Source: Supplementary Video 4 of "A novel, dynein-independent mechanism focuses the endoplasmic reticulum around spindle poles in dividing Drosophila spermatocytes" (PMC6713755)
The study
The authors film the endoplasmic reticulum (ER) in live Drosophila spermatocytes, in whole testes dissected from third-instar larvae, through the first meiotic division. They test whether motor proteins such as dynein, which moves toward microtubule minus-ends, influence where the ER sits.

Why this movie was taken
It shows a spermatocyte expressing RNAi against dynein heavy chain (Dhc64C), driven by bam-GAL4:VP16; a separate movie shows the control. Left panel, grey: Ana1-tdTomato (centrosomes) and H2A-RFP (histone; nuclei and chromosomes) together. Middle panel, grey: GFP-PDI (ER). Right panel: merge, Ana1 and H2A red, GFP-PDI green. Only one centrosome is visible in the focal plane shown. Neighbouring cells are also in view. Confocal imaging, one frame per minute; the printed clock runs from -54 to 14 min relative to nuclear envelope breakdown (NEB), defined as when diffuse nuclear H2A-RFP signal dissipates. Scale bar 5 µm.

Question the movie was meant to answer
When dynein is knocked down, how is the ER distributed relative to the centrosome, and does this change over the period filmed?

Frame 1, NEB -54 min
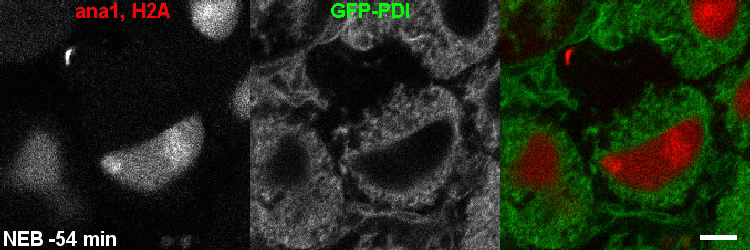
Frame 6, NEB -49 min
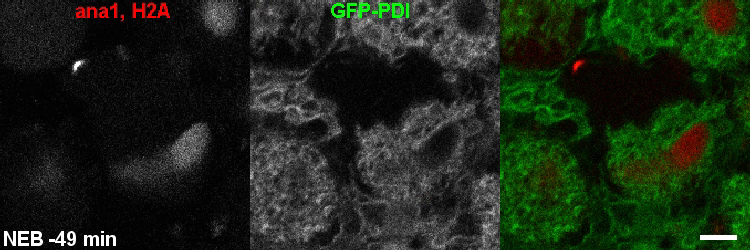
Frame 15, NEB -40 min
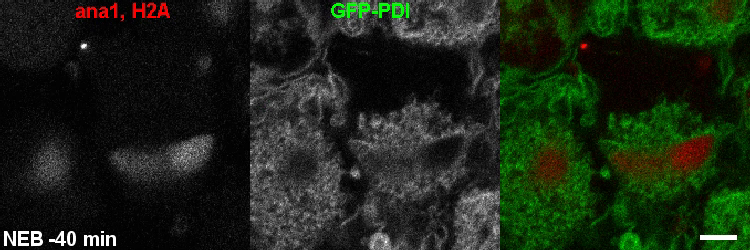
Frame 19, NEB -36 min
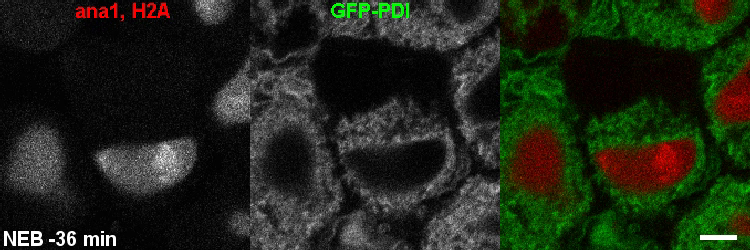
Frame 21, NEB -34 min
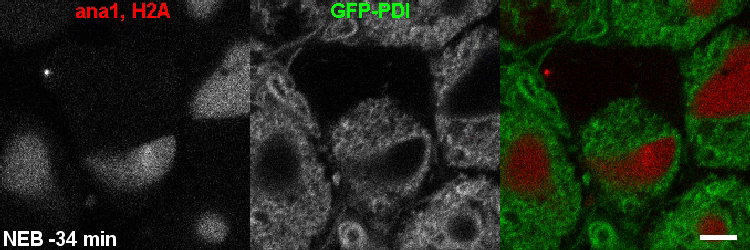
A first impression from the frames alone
A large, sharply bounded ER-exclusion zone persists for about 30 min beside an undocked centrosome, then is lost within minutes. Seen: GFP-PDI is almost absent from a region as large as the nucleus from -54 to about -23 min, through several focal levels. ER then closes around and fills it between -22 and -10 min. Established: in the control movie ER spreads through the cytoplasm, and in a tubulin-labelled Dhc64C-depleted cell large asters occupy a similar zone well before ER enters. Inference: an aster alone does not recruit ER. Dynein may be needed for interphase-like ER spreading, while a later prophase switch (for example Cdk1, Polo or Aurora activity) lets ER engage microtubules without it. The zone could instead be packed with mitochondria or another displaced organelle, and dynein loss might segregate organelles into blocks.

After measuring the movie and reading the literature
Without dynein, ER avoids centrosomes until division begins
In fly sperm-precursor cells depleted of the motor dynein, the cytoplasm around the centrosomes holds almost no endoplasmic reticulum until shortly before division, when the reticulum moves in along microtubules; this is the source paper's own main result.

Before meiosis a fly spermatocyte normally has endoplasmic reticulum (ER) throughout its cytoplasm, including around its cortical centrosomes. In the dynein-depleted cell filmed here a nucleus-sized block of cytoplasm beside the centrosome has almost none. The followed cell shows this in 2 of 2 Dhc64C RNAi movies and in 0 of 2 controls.

What was never tested comes first. No experiment here touches Cdk1, Polo or Aurora, and no mitochondria or Golgi marker was filmed. The trigger of the later change and the full content of the zone are therefore inference.

What is seen: the dark area measures 101-155 µm² from -54 to -24 min, against 41-78 µm² for nearly all nuclear sections, with a boundary 1.2-1.6 µm wide. It is cytoplasm, since its faint red haze is about twice that outside the cell, and it persists through several plane changes. ER beside the centrosome is 0.07-0.17 of the cytoplasmic level until -18 min, against about 0.9-1.2 in the two controls at similar stages.

The ending is less clear. ER tongues grow along the flanks from about -25 min and the area falls from 126 to 73 µm² by -14 min, then to 14 µm² in one frame. The plane shifts at that frame, so the sudden filling is at least partly a change of plane. In Video 3 the loss is slower and incomplete at -2 min.

Video 3, with labelled microtubules, shows the zone full of aster microtubules, while ER beside the aster stays at 0.25-0.39 until -20 min and reaches 1.04 at -16. In this one cell microtubules are present for at least 20 minutes before ER joins them, so an aster alone does not recruit ER.

Evidence against a wider claim: in the paper's Figures 4b, 5b and 6b the ER-poor region of dynein-depleted cells stays near the aster and looks smaller than the nucleus, and neighbours in this movie show no obvious zone in plane. The constant feature is low ER at the centrosome; the large block may depend on how far the centrosome lies from the nucleus.

None of this is new. The source paper states that ER is "entirely excluded from centrosomal MTs" (0.27 against 1.60, n=5 each), shows this very cell in Figure 3b, plots the time course in Figure 2, blocks the movement with colchicine, and suggests cyclin-dependent kinase activity as the switch. Only measurements and caveats are added here.

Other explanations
1. Gap between cells, or a neighbour lacking GFP: about 0.03. Against: red haze is about twice that outside, the centrosome sits at its edge, ER later enters it, and the paper outlines it within the cell.
2. Focal or display artefact as the source of the zone: about 0.02. Against: it survives several plane changes and recurs with another ER marker. A plane change does explain at least part of the frame 41-42 loss.
3. Region packed with mitochondria, Golgi or another organelle that excludes ER: about 0.1 as main cause, perhaps 0.3 as a contribution. For: no such marker was filmed, and the zone's size varies between cells. Against: no positive evidence, and ER enters along microtubules. Untested, not excluded.
4. Geometry alone (undocked centrosomes lie farther from the nucleus): about 0.1 for low ER at the centrosome, more (about 0.3) for the zone's size, since cells with the centrosome nearer the nucleus have smaller zones (by eye). Against: Video 1 centrosomes are at the upper cortex at first, with ER around them; RNAi cells later bring ER to centrosomes that are still cortical.
5. Plus-end transport of ER unopposed after dynein loss: compatible with the main explanation, untested, about 0.4 as a contributor.

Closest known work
PMC6713755 (opened; the source, nearest): same cell, same observation, same inference. Left as new: only zone area, edge width, the plane-change caveat, and the remark that zone size differs between its figures.
PMC4554919 (opened, passages): ER gathers on astral microtubules in Drosophila spermatocytes and neuroblasts at division and needs centrosomes/Asterless; the passages read concern no dynein depletion and no interphase ER-free zone.
PMC317275 (opened, passages): centrosomes held at the plasma membrane of spermatocytes by asp mutation or colcemid; same undocked geometry, but the passages read do not describe where ER sits relative to these asters.
PMC7759381 (abstract only): in frog egg extract organelles including ER move inward with dynein at the aster edge; different system.
PMC10450580 (abstract only): mitochondrial balls beside the nucleus in premeiotic fly spermatocytes colocalise with ER, so they do not match an ER-free zone.

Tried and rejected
Gap between cells: rejected by the red haze. Focus as cause of the zone: rejected. Abrupt filling at -13 min as pure biology: not accepted, the plane changes there. A general nucleus-sized block: not accepted, as Figs 4b, 5b and 6b show smaller regions. "Lost within minutes" as general: not accepted; in Video 3 the patch falls slowly and an 81-127 µm² dark area is present again at +14 to +34 min, but control metaphase cells also have ER-free cytoplasm away from the poles, so no claim is made from it. Patches in controls were 17 µm² or less in Video 1 to -16 min; in Video 2 patches to 15 µm² to -18 min were mostly at the cell edge or label, and larger ones (to 33 µm²) came later. Failed measurements: my fixed box for frame 1 caught ER at its edge; Ana1 tracking failed in frames 10-19 and 52 and in frame 1 of Video 2; nuclear area near and after NEB is not valid.

